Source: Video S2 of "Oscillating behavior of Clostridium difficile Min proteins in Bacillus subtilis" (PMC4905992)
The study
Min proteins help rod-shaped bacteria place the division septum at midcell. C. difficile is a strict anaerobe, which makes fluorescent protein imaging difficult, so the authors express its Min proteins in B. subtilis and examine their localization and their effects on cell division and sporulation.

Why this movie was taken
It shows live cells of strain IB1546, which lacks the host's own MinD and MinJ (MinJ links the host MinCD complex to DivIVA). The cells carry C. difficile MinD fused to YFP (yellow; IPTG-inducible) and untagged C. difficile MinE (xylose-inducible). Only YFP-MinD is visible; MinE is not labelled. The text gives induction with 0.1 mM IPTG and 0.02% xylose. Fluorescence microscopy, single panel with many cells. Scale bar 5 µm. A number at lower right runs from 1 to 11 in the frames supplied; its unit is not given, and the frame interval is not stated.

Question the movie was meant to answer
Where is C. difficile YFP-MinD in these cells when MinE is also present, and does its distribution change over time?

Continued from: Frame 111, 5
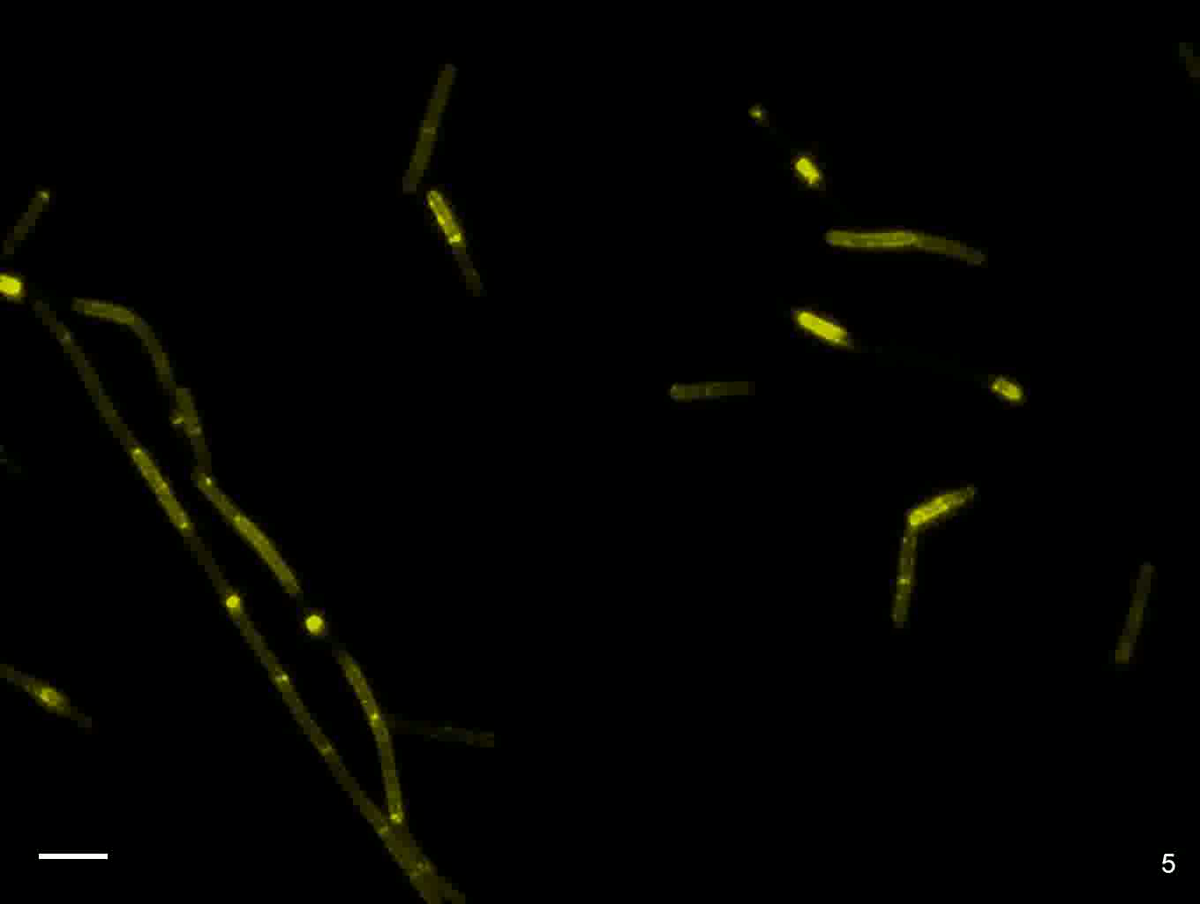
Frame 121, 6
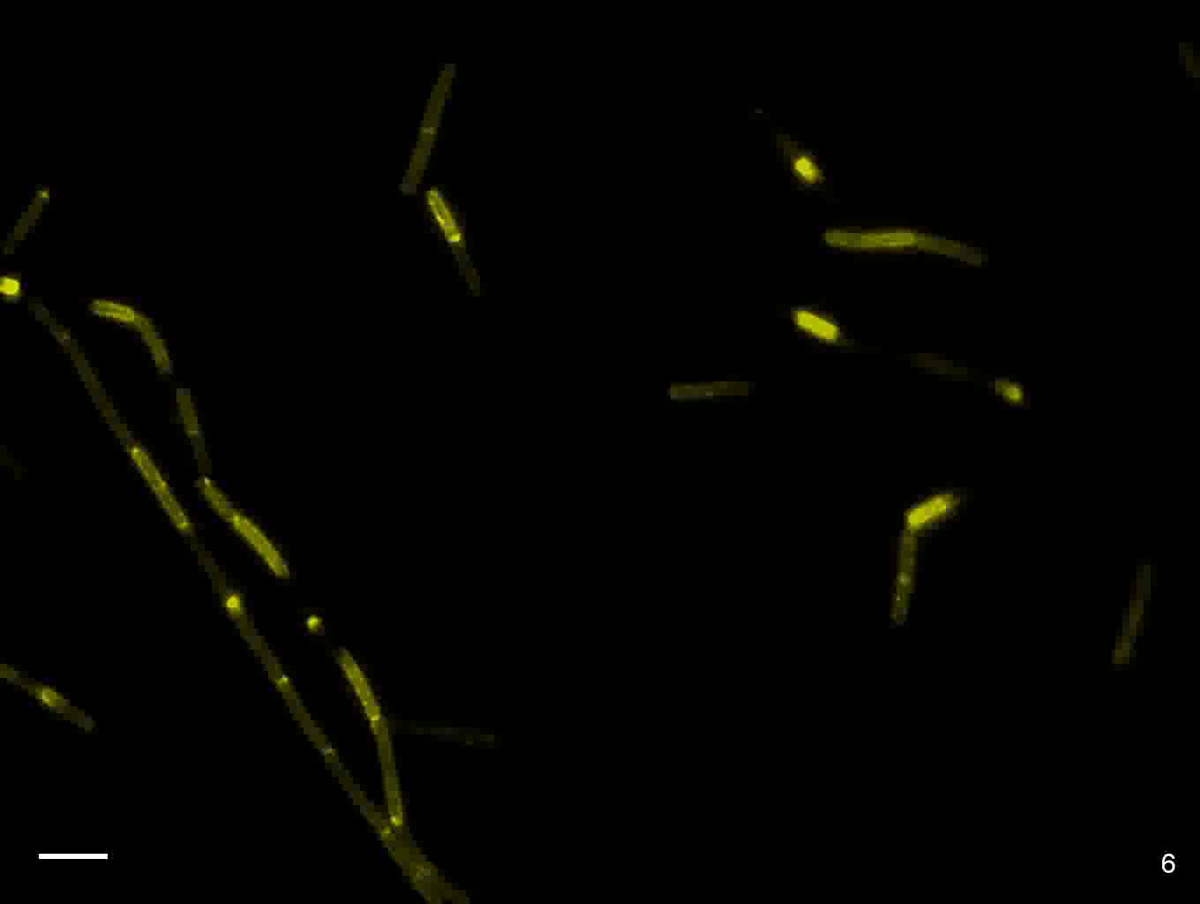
YFP-MinD's relocation now becomes plain. In the second chain the compact body loses half its remaining MinD and shrinks to a spot, while the curved zone and the zone below the body each gain about 40%. These growing zones also pull in at their edges as they brighten, leaving darker gaps. A walled rod cannot shorten this way; what shrinks is a MinD zone inside a longer cell, as expected if MinE strips MinD from the zone's edge.

On the right, a first exchange between the two ends of one segment begins. A dim rod of MinD appears in the gap between the two bright patches just as the far patch loses about a third of its signal. The near end of the far patch's cell is a natural place for released MinD to rebind, although a cell boundary there has not been shown. The bent pair's bright cell likewise loses MinD from its outer arm and gains it next to the joint, and at upper right the spot beyond the small bright cell almost vanishes. In the short cell near the field edge, MinD builds on the far side as its middle patch dims.

The straight chain's septum-like bands and compact body hold position, so these shifts are not a change in the whole image. MinD there is retained or exchanging in place.

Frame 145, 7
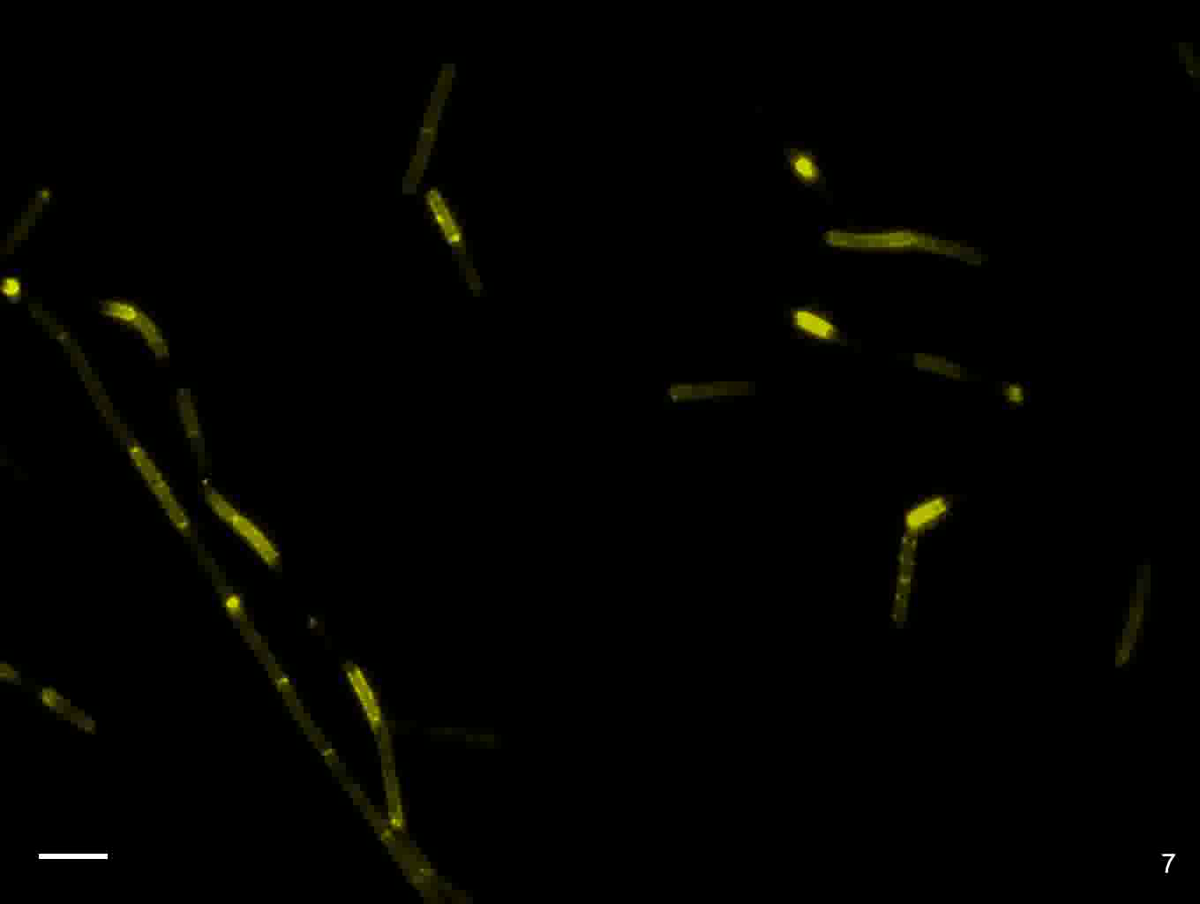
YFP-MinD is being lost at some sites and gained at neighbouring ones. In the second chain, the compact body fades almost to nothing, while its counterpart in the straight chain stays bright beside steady septum-like bands, so uniform bleaching cannot explain it. The zone below gains about a fifth and pulls back from the lost body, and the curved zone and the zone above keep their MinD while shortening. MinE-triggered hydrolysis and release, with rebinding in the neighbouring zones, accounts for loss in one place, gain in the next and shrinking edges together. The body was therefore probably a MinD zone and not a minicell, whose sealed septum would have trapped its MinD.

On the right, the rod of MinD in the gap doubles and sharpens while the far patch contracts to a spot at the outer tip. Loss at one end with gain at the other is the pattern of a pole-to-pole transfer within one cell, probably about 8 µm long. The bent pair's bright cell loses most of its remaining outer signal and concentrates its MinD beside the joint. In the short cell near the field edge, MinD continues to leave the middle patch and build on the far side.

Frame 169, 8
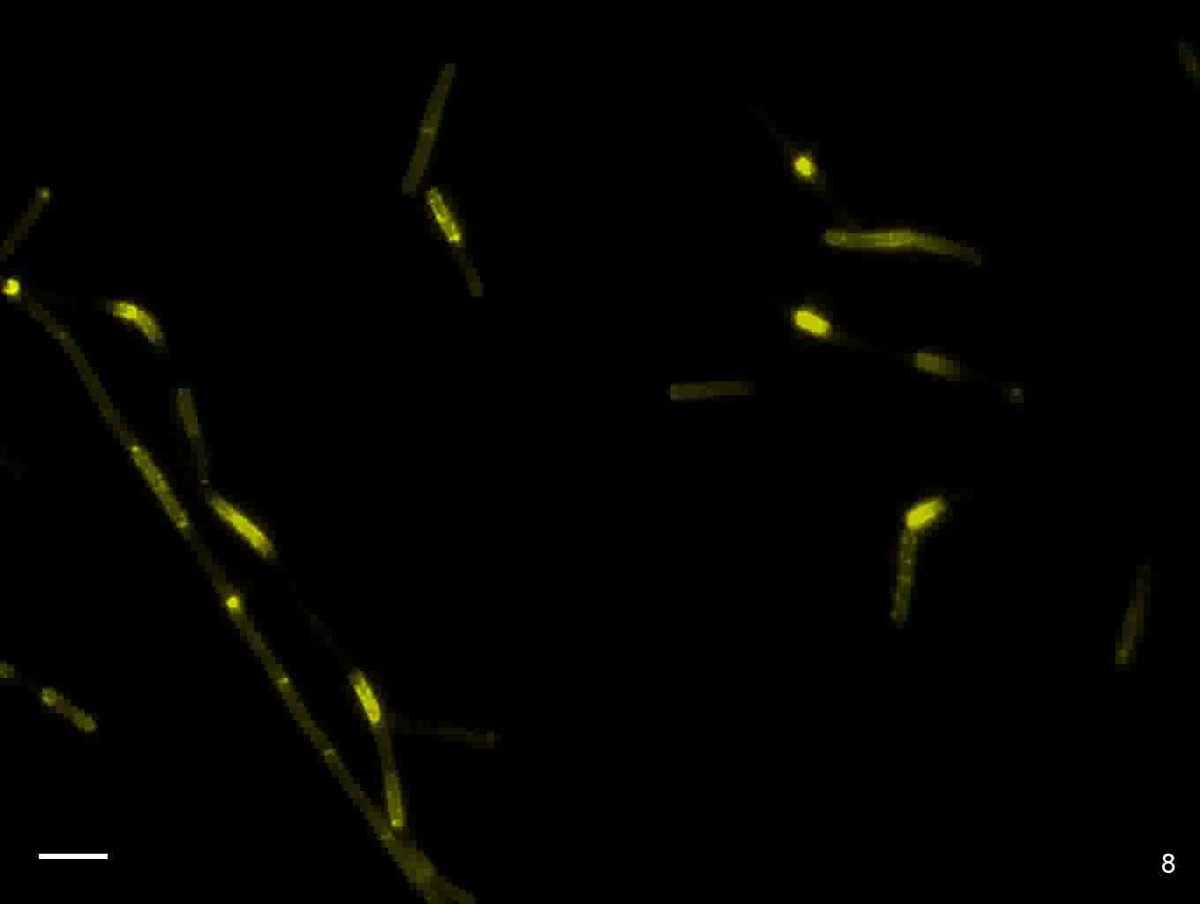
YFP-MinD has completed its departure from the second chain's compact site and is packing into tighter zones on either side. A faint, narrow strand of MinD runs through that site and joins the flanking zones, so the material between them is a continuous filament or chain that holds little MinD at this moment. The curved zone and the zones above and below the lost body shorten again, and their rims merge into bright cores as MinD concentrates. MinE acting at zone edges would produce this contraction.

At the lower end of the same chain, MinD begins draining from the upper half of the last visible segment as its lower half brightens. On the right, the end-to-end exchange is nearly complete: the spot at the outer tip has almost gone, while the newer zone brightens at the opposite end of the segment. In the short cell near the field edge, signal at the far end keeps building as the middle patch fades. Thin strands also emerge on both sides of the small bright cell at upper right, again revealing cell length that held too little MinD to see.

The straight chain keeps its compact body and main septum-like bands, so focus cannot have changed greatly across the field.

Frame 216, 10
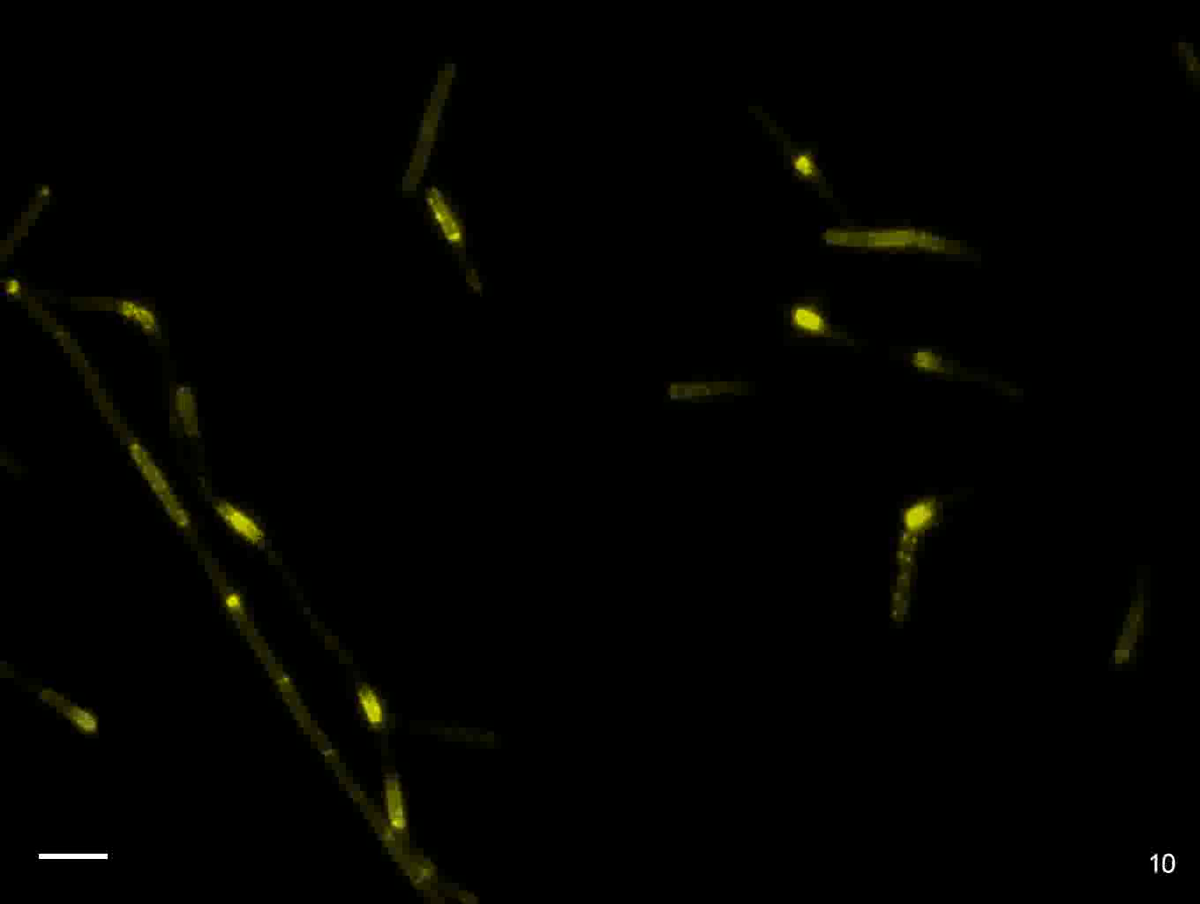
YFP-MinD shifts end to end in several separate cells. In the short cell near the field edge, the older patch fades to about half as signal doubles at the far end. In the lowest visible segment of the second chain, the upper half empties while MinD gathers in the lower half. A dim, unconnected cell at far right also loses about half the signal in its upper half and gains in its lower half. MinE-driven release and rebinding explains opposite changes at the two ends of a cell; tilt could mimic it in one cell, but less easily in several with different orientations.

In the second chain the dense zones contract further, the one above the lost body from about 4 to under 3 µm. Meanwhile dim stretches become clearer beside the curved zone and through the site of the lost body. MinD is probably leaving the zone edges and starting to rebind in the territory between them. On the right, the newer zone has packed into a compact focus, and very dim signal now stretches from it toward the far tip.

The straight chain keeps its main bands and compact body, so these dynamics differ among cells.

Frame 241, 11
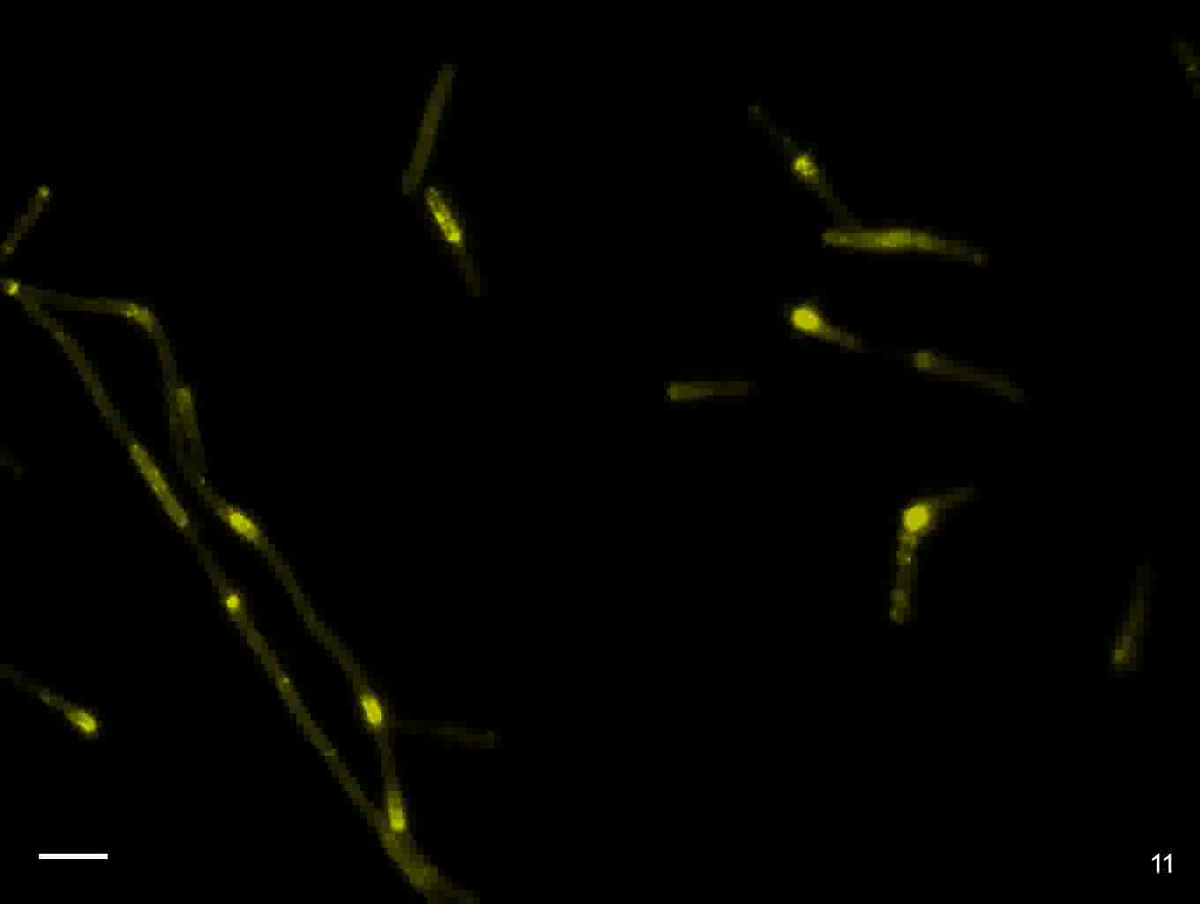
YFP-MinD now begins to reoccupy territory it had left. In the second chain the dense zones weaken as the dim stretches between them fill into a nearly continuous filament, running through the site of the lost compact body and on to the small remnant of the bright zone at the field edge. At right, the newer zone loses about a third of its MinD while signal rises along the segment toward the tip emptied earlier: the start of a return swing. The bent pair's bright cell shows the same turn, its outer arm reappearing as the zone by the joint weakens, and the last segment of the second chain refills its upper half. The short cell near the field edge has not turned; its far end still holds its MinD.

MinE probably drives this by stimulating MinD's ATP hydrolysis and release, with rebinding elsewhere; in E. coli filaments MinD likewise forms an oscillating striped pattern (PMC1484588). Cells look slightly brighter overall here, which makes dim stretches easier to see, but it cannot explain dense zones losing signal at the same time. No zone has regained its full strength, so this is the beginning of a reversal and not a full cycle. The straight chain's bands and compact body stay put, so not all MinD is equally mobile.

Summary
MinD-ATP binds the inner membrane. In E. coli, MinE triggers its hydrolysis and release, so MinD zones shrink and reform elsewhere. At clock 1, YFP-MinD lines rims, marks septum-like bands and forms dense zones. Between clocks 2 and 4 the second chain's compact body loses over half its MinD while a curved zone appears and the zones flanking the body lengthen. The same changes continue through clocks 5 and 6, and the body is nearly gone by clock 7. The newer zones then contract, and by clock 11 dim MinD refills the filament between them. At right, MinD shrinks toward one end of what is probably a single cell about 8 µm long, while a new zone forms at the other end from clock 6, dominates by clock 8 and starts to give way at clock 11. The straight chain keeps its pattern throughout. Repeated frames at one clock reading add nothing.

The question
The movie answers largely. YFP-MinD lies at the membrane, probable septa and poles, and in dense zones, and its distribution changes over time in a subset of cells. The best evidence is the end-to-end switch in the cell at right (clocks 3, 6, 8, 11), the loss of the second chain's compact body between growing, then shrinking, neighbours (2, 4, 7, 11), and the shift toward one end in the short cell near the field edge (1, 7, 11). Opposite changes in adjoining zones, beside stable cells, argue against focus or bleaching alone. This is about half a cycle of a MinE-type oscillation plus the start of a return. In the paper's companion movie, one cell lacking only host MinD shows the same sequence: the share of YFP-MinD in one half rises from about 1% to 92%, then begins to fall. E. coli YFP-MinD also oscillates in B. subtilis with MinE, including without MinJ, but not without MinE (PMC3542138). I saw no repeated full cycle, the time unit is unknown, and there is no C. difficile MinE-free control here.

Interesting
1. The second chain probably carries a standing wave. Three zones that grow and then contract lie about 17 to 18 µm apart, and dense patches that empty meanwhile sit about midway between them. Alternate zones would then be roughly 9 µm apart. Confidence is fairly high for the antiphase, moderate for one unseptated filament, since a short cell overlaps part of it. In E. coli filaments the repeat is only slightly longer than about 4 µm (PMC1484588), so the wave here may be unusually long. A membrane stain and longer imaging would test it.

2. Mobile and static MinD coexist. The straight chain's bands and compact body persist without MinJ while nearby zones move. A differing MinE:MinD ratio, doubled membrane at septa or immobile aggregates could explain this; E. coli YFP-MinD likewise forms dots of reduced mobility in some B. subtilis cells (PMC3542138). I am confident of the difference, not its cause. Labelled MinE, separate inducer titrations, photobleaching and a MinE-free or ATPase-dead MinD strain would help.

3. The straight chain is growing. Its outer bands move apart by 5.0% (35.2 to 36.9 µm) between clocks 1 and 11, in proportion on both sides of a fixed central body, while unconnected cells hardly move, so drift or rescaling is unlikely. If growth is exponential, that is about 7% of a doubling time. Were doubling 30 to 60 minutes, an assumption, the series would span about 2 to 4 minutes and the half cycle a little less. That would be slower than the 1.5 to 3 minute full period of E. coli MinD in B. subtilis lacking MinD and MinJ (PMC3542138), or similar to it at the fast end. Confidence is moderate for growth, low for the timing. Timed phase-contrast imaging of the same cells would settle it.

